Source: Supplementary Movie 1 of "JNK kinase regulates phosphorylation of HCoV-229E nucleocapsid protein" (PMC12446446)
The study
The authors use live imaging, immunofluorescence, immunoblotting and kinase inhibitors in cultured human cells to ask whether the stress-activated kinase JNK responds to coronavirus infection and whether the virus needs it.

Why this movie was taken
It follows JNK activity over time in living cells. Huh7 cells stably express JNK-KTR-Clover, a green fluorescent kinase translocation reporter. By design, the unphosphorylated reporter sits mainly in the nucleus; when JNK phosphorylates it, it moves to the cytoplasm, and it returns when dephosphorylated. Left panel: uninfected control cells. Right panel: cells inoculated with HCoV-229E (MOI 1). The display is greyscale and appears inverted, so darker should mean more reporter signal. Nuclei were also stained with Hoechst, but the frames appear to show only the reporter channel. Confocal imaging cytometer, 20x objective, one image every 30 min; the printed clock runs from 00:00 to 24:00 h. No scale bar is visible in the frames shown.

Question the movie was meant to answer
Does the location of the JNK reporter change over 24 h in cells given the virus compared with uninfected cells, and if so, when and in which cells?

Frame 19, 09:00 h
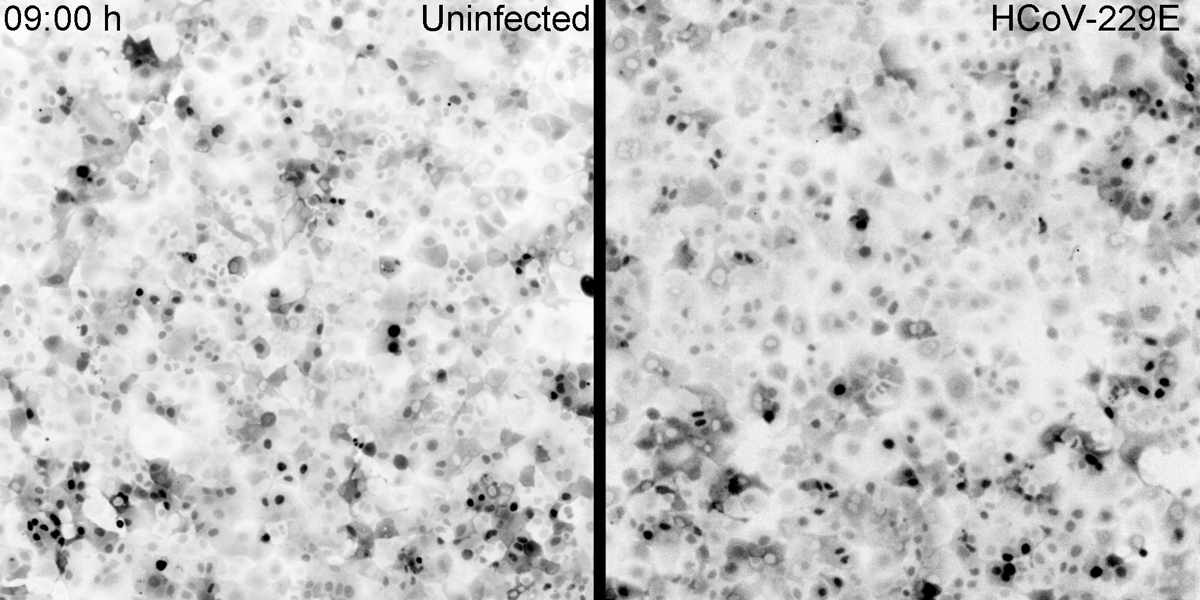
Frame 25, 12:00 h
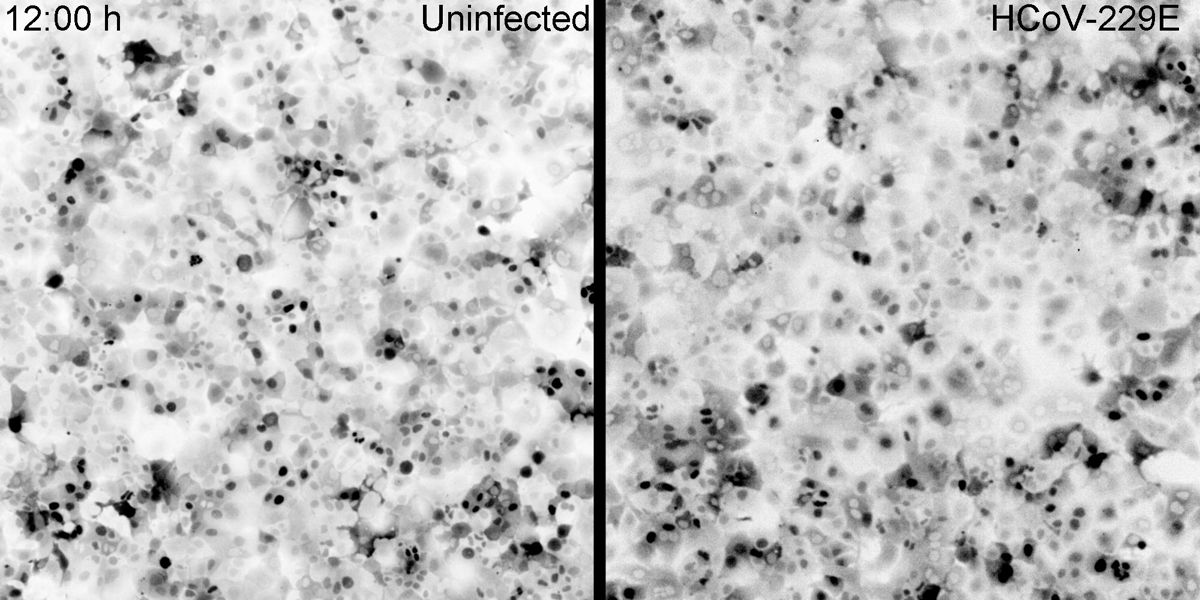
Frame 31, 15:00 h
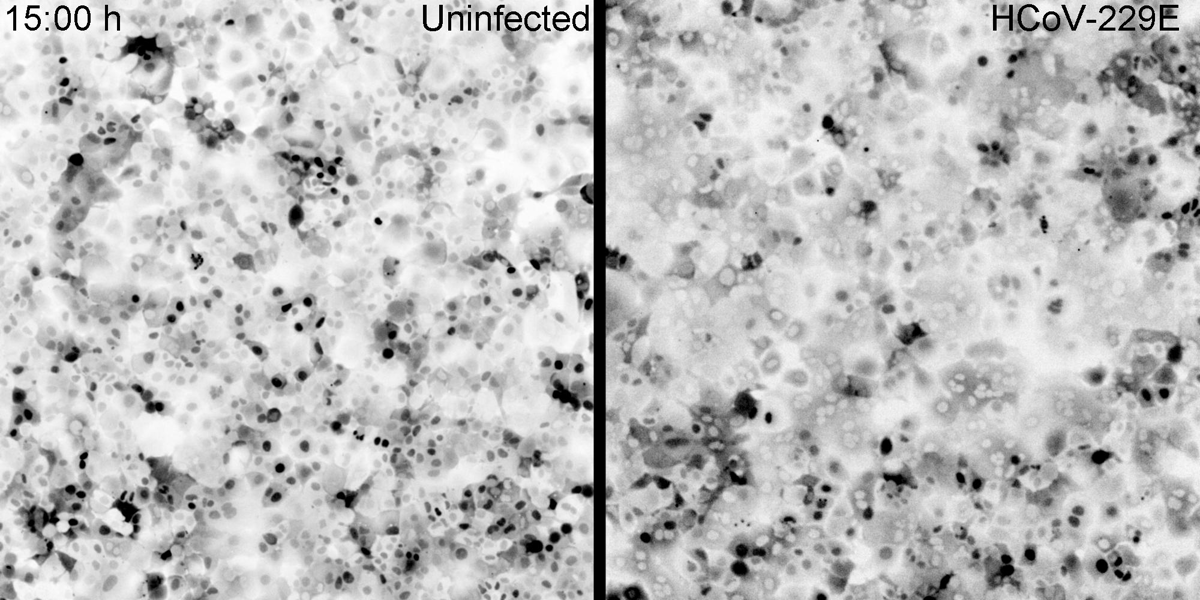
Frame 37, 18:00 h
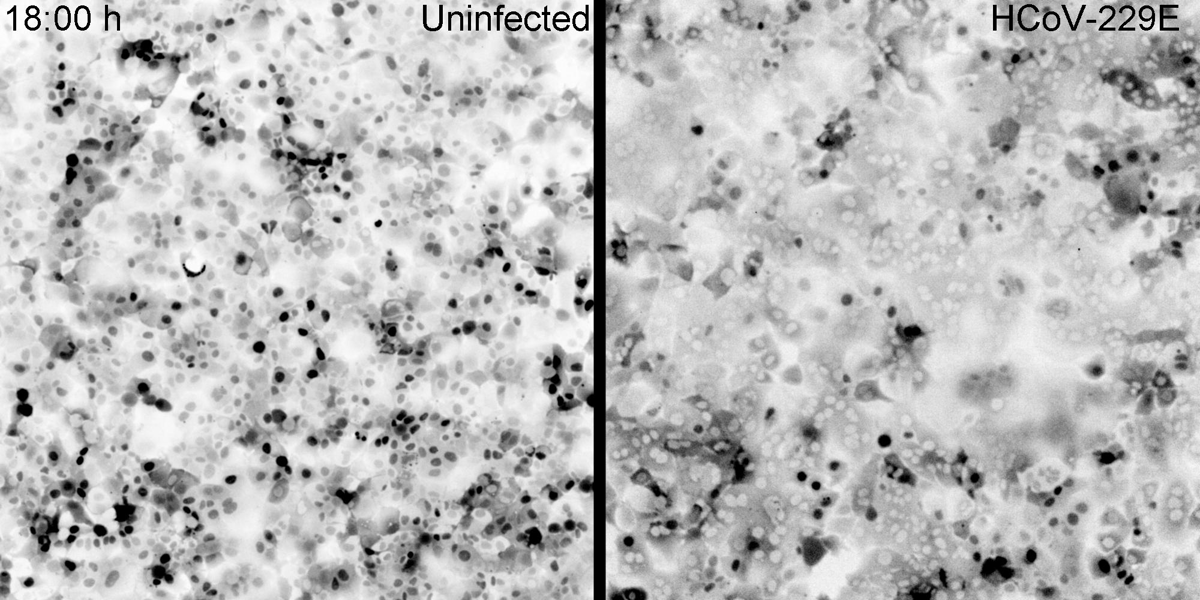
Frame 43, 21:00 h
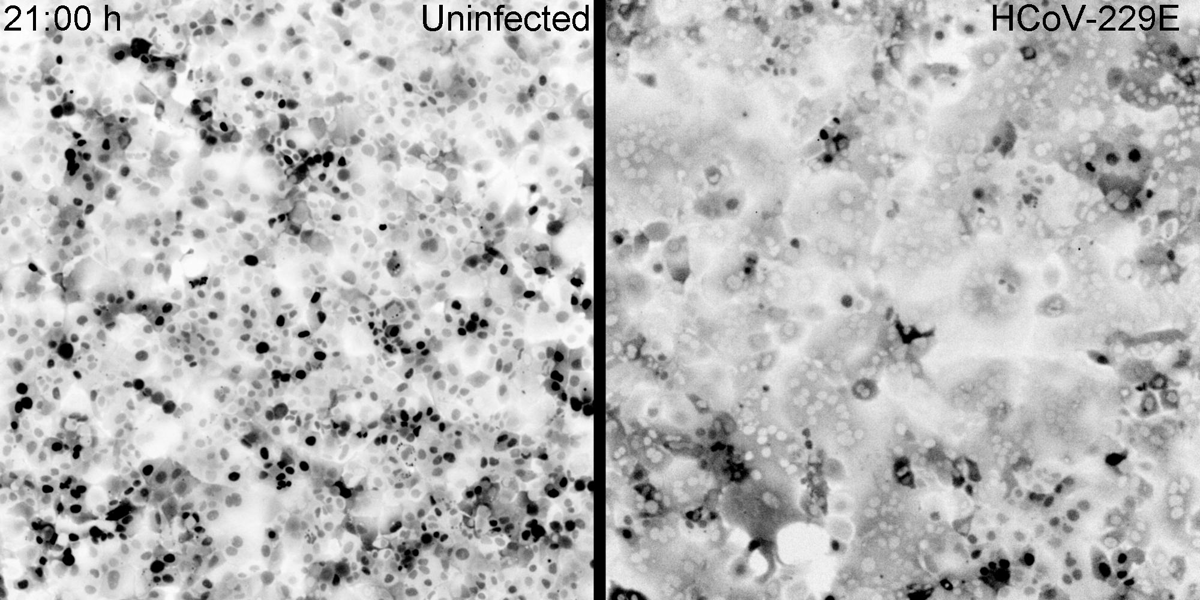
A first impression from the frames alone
Strong expressers compact into dense bodies, then abruptly open and lose their reporter into the surrounding sheet. Frames: the first body shows several reporter-filled nuclei at 10:00 h, becomes a rounded grey body by 11:30 h and is dense from about 13:30 to 15:30 h. One frame later (16:00 h) it is an opened, rounded body with pale nuclei, and it fades into the sheet by 18:00 h. The second stays dense until about 19:30 h, then becomes a broad grey body continuous with a sheet holding pale nuclei. Inference: cells may round up while resisting or preparing for fusion, then a fusion pore suddenly widens and equalises the cytoplasm. Lysis is the main alternative. A repeated compaction-then-discharge sequence would give a visible timestamp for fusion.

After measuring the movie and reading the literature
A dense cell body empties into fused sheet
In coronavirus-treated cells, three dense reporter-filled bodies suddenly lost their signal, but in only one of the three could the signal be seen appearing in the neighbouring fused sheet, and condensing beforehand was not shown to be a general step.

Limits first: no membrane marker, second colour, impermeant dye or inhibitor exists for this movie, there is one well per condition, and frames are 30 min apart. Fusion is therefore inferred.

The source paper already reports that cells forming syncytia show a strongly cytoplasmic JNK reporter. The question is whether dense, strongly expressing bodies condense and then suddenly empty into the sheet.

Sudden change is seen in 2 of 2 named bodies. Body 1 is dark until 15:30 h; at 16:00 h it is an open, rounded body with several pale nuclei, then fades over 1-1.5 h. Its core falls 206 to 147 in one frame while the far field is flat, yet signal within 30 pixels is conserved (223k to 233k). Opening thus looks like unpacking. No recipient was found: 1 of 16, 2 of 20 and 1 of 23 nearby sites brightened in the next three frame pairs, none touching it.

Body 2 is better. Sharp at 19:00 h, it blurs into the sheet at 19:30 h. Cytoplasm beside tracked nuclei brightened by at least 20 grey levels at 7 of 14 sites, against 0 of 10 in the frame pair before. In 4 of 7 the nucleus stayed pale, unlike an overlying flap; in 3 it brightened, and 2 of 14 sites dimmed. Measured gain is twice measured loss, and the sheet contracts strongly from 20:00 h with equally large gains. Mixing after fusion is the best reading (about 75%), for this one body.

A third body at (742,543) lost its signal over 30-60 min, leaving a pale nucleus-like outline, again without measurable gain nearby. So recipient gain is 1 of 3.

The condensing half is weak: 0 of 2 bodies shrank over the usable window, though both darkened and body 2 became rounder. Contrast jumps corrupt earlier frames. Both bodies had pale nuclei, so they were probably small syncytia already. Resistance to fusion and a widening pore are untested.

A repaired scan gave 8 infected hits (6 locations) in 199 body-frames and 0 in 179 uninfected; a stricter position match gave 9 and 3. Repeats and false hits are included, so infection dependence is only hinted.

Soluble-protein mixing in spike-driven fusion has been filmed at finer resolution (PMC10507024), and lytic death of syncytia is known (PMC8384103). What remains is one probable new instance in a 229E culture. Fig. 1 and the supplement do not show it.

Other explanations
1. Lysis or membrane rupture (body 1 about 20%, body 2 about 7%, body 3 about 35%). For: rapid loss and no recipient in bodies 1 and 3; spike-induced syncytia are known to die lytically (PMC8384103). Against: body 1 keeps its local total at opening; body 2's neighbour gains. No dye test exists, so it is not excluded.
2. Respreading, flattening, contraction or a plane change without fusion (body 1 about 35%, body 2 about 18%, body 3 about 10%). For: body 1's local total is unchanged at opening (223k to 233k); the sheet at body 2 contracts strongly from frame 41; three of seven nuclei there brightened. Against: four of seven stayed pale and nuclei were nearly stationary at 39-40.
3. Whole-field focus, gain or display change (<5%). Against: far field flat across both events. It does affect the build-up phase.
4. General behaviour of dense cells, infected or not. For: by eye, uninfected dense bodies at (509,521) f29-30 and (483,491) f43-44 also break up or fade; the 3-px scan flags 3 uninfected against 9 infected frames. Against: the 6-px scan gives 0 in 179 uninfected and 8 in 199 infected body-frames. The 8 hits are only 6 locations; 3 hits are the two named bodies, and at least 2 others are not discharges. One well per arm, so infection dependence is untested statistically.

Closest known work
Nearest, PMC10507024 (opened by passages): 4D imaging of SARS-CoV-2 spike-driven fusion; mCherry enters ACE2-GFP cells, then a pore appears and widens. Same: a soluble protein mixing at fusion. Differs: transfected cells and finer staging, no 229E infection. What is left as new is one probable instance in a 229E-infected reporter culture.
PMC8384103 (opened): spike/ACE2 syncytia grow, bubble and rupture with LDH release through caspase-9/GSDME. The lysis rival; not 229E, no transfer to a sheet.
PMC8610601 (opened by passages): tagged spike tracked cell to cell through membrane fusion; the marker is spike, not a cytosolic reporter.
PMC12446446 (source, opened by passages): syncytia with cytoplasmic reporter in this movie, no event analysis.
PMC5823155 (not opened; abstract): HIV Env cell-fusion quantification.
Ten searches gave no title or opening describing compaction before discharge; they cover titles and abstracts only.

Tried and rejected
A first automatic drop scan found nothing but also missed both known events; discarded. The repaired scan recovers both (32-33 at body 1; 39-41 at body 2). Fixed-threshold counts change with contrast jumps and were not used; gain-normalised tracks served only to list candidates. Hits rejected by eye: (662,440) f6-8, dense material re-sorting into dark nuclei; (752,464) f47-49, tissue moving at the gap. (868,468) f39-41 appears at f39 and is gone by f41 (ring 12-20 px 93, 109, 70), possibly a cell passing through; not counted. A mass budget did not close. The earlier single-nucleus comparison was replaced by all tracked nuclei, which weakened it: 4 of 7, not all, stayed pale. Two of four further fixed spots first placed on sheet nuclei also rose (58>124, 49>87); those may no longer lie on nuclei.

